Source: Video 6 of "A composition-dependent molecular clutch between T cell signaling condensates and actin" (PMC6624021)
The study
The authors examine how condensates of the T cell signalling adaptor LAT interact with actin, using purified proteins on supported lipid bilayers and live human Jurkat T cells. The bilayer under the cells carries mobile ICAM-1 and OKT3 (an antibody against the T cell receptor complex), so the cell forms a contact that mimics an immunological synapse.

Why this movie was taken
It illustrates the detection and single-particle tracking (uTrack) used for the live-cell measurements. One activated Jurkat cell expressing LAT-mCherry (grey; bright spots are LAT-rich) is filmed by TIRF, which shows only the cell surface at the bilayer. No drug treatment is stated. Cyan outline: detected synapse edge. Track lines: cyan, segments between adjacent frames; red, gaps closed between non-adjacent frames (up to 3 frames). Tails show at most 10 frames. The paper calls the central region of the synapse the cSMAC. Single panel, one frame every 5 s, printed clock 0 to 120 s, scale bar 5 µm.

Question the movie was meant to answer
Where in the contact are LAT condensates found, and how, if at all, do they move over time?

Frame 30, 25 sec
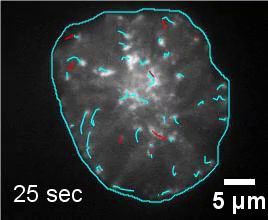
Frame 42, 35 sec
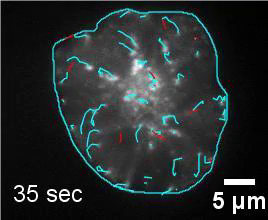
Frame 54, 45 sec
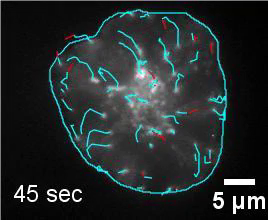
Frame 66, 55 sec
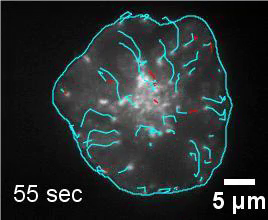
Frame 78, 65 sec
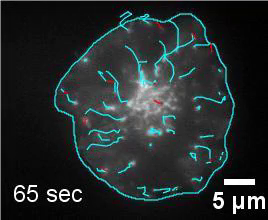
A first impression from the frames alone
LAT clusters at different radii change heading at nearly the same time, and the sideways part of their motion reverses on the left flank. Seen: until about 30-35 s the lower-left clusters run up the flank, a clockwise sideways component around the pool. From about 35-45 s they bend across and slightly down, which is counterclockwise. In the same interval the elongated left cluster and the upper-left cluster swing downward, and the pair above the centre curves toward the pool. Known: the usual explanation for bent paths is that a cluster crosses at a given radius from retrograde actin flow into actomyosin arcs, and altered Grb2 is reported to disturb radial paths. Inference: clustering of turns in time across several radii fits that poorly. It suggests the whole cortex re-aimed, for example when the flow focus moved or a cortical swirl changed sign. The turns are not perfectly synchronous, since one lower-left track starts bending near 25 s.

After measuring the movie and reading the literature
Left-side LAT clusters turn together in one cell
In one T cell (1 of 1 recording of this event), signalling clusters on the left and top of the contact changed direction at similar times whatever their distance from the centre, as the contact re-aimed; this cell is the recording the paper shows elsewhere as a mutant whose clusters stray from straight paths.

LAT clusters are normally carried to the centre of the synapse by actin. A bent path is usually read as a cluster crossing from outer flow to inner arcs, which predicts a bend at a given radius. The reader proposed that here the bends share a time.

What limits this comes first. It is one event in one cell, with no actin image, so the cause is inferred. In four other cells, time predicted sideways motion better than radius in two and not in two.

On the left flank the observation holds. Lower-left clusters climb until about 25 s, then cross and dip by 35-45 s; about the pool this is clockwise, then anticlockwise.

Each of the 25 images of Video 6 best matches the Video 10 LAT channel at the same clock time. The cell captioned LAT-mCherry is therefore the Grb2Basic cell, the paper's example of clusters that stray from radial paths. Video 6 should not be used as a normal cell.

I re-tracked that overlay-free channel. Leaving each track out in turn, angle plus radius predicts almost none of the sideways speed (R2 0.02); angle plus time predicts 0.35, above a shuffled 95% limit of 0.17. Subtracting contact or pool motion leaves 0.22-0.25, still above chance. Of 21 early-born movers 18 turn by more than 40 degrees, 6 to 18 um out, median 30 s.

Over the same window the pool stops drifting up and travels about 3.4 um down and right. Convergence rises about fourfold, uniform motion reverses, the upper-left edge withdraws and the lower-right edge advances. I favour a contact that re-aimed while centripetal flow set in.

Several measurements cut against a simple version. The right side is out of step: lower-right clusters rise most at 25-35 s and upper-right ones reverse only at 45-60 s. With pool motion removed, the lower-left anticlockwise phase becomes nearly radial, so sideways-then-radial is the safer description there. Eight of 17 late-born movers also turn, and late tracks are only slightly straighter, so a Grb2Basic effect may coexist. Rotation does change sign, but a pure swirl does not fit the lower right.

The paper reports the bends and shows one sideways-then-radial track, without shared timing in the passages read. Synapse symmetry breaking and direction switching by actin waves in primary cells are known. I call it a new case of a known kind. The caution that contact-wide flow changes could be scored as molecular deviation is untested in the paper's other cells.

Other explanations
1. Private switch of each cluster from a pre-engagement wander to radial motion (Fig 4-figsupp 2C,D): about 20%. For: lower-left paths relative to the pool are sideways-then-radial, convergence rises, right-side timing differs. Against: neighbours share the early direction and time-shuffling tracks destroys prediction.
2. Bend at the retrograde-flow/arc border, strengthened by Grb2Basic (the paper's reading): about 12% as main cause. For: the cell expresses Grb2Basic; 8/17 late-born movers still turn; late tracks are hardly straighter in absolute deviation (0.85 against 1.03 um, p=0.47; as a ratio 0.16 against 0.21, p=0.037). Against: radius has no predictive power.
3. Pure cortical swirl changing sign: about 5%. For: fitted rotation reverses, intervals excluding zero. Against: lower-right clusters move up, not down, while the left is clockwise or turning; the lower-left anticlockwise phase vanishes when pool motion is subtracted.
4. Drift or linking artefact: about 3%. Bright heads sit at track tips; an independent tracker on the clean channel agrees; drift-corrected tests stay above null.

Tests that would separate 1, 2 and the main reading, and could not be run: F-actin flow in this cell, and the other Grb2Basic and Grb2 cells.

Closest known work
Nearest: PMC6624021 (source; opened): same cell and bent paths, explained by position and Grb2Basic adhesion. Left as new: shared timing across radii on the left and top of 1 cell, with the moving pool. PMC12936205 (opened): microclusters switch direction on meeting actin wavefronts; differs in primary cells and inward/outward sense, and anterograde actin flow was missing in Jurkat. PMC7049817 (opened): synapse symmetry breaking and polarisation over 10-20 min; no shared microcluster turns in the passages read. PMC3421155 (abstract only): myosin IIA and synapse maturation. Five searches returned no paper on shared heading changes as the pool moves; they covered titles and abstracts only.

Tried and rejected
Single focus point from the linear fit on overlay vectors: unstable, discarded. In that same fit the early rotation interval included zero, so the rotation claim rests on the clean channel only. Thresholded pool centre jumps between bright pieces early; texture registration added. Block correlation on Video 6 agrees for the lower left but is erratic elsewhere because of the overlay. First contact outline failed in several frames and was replaced; 100 s still failed. Straightness in other cells gave 5-22 tracks per cell and is not used.

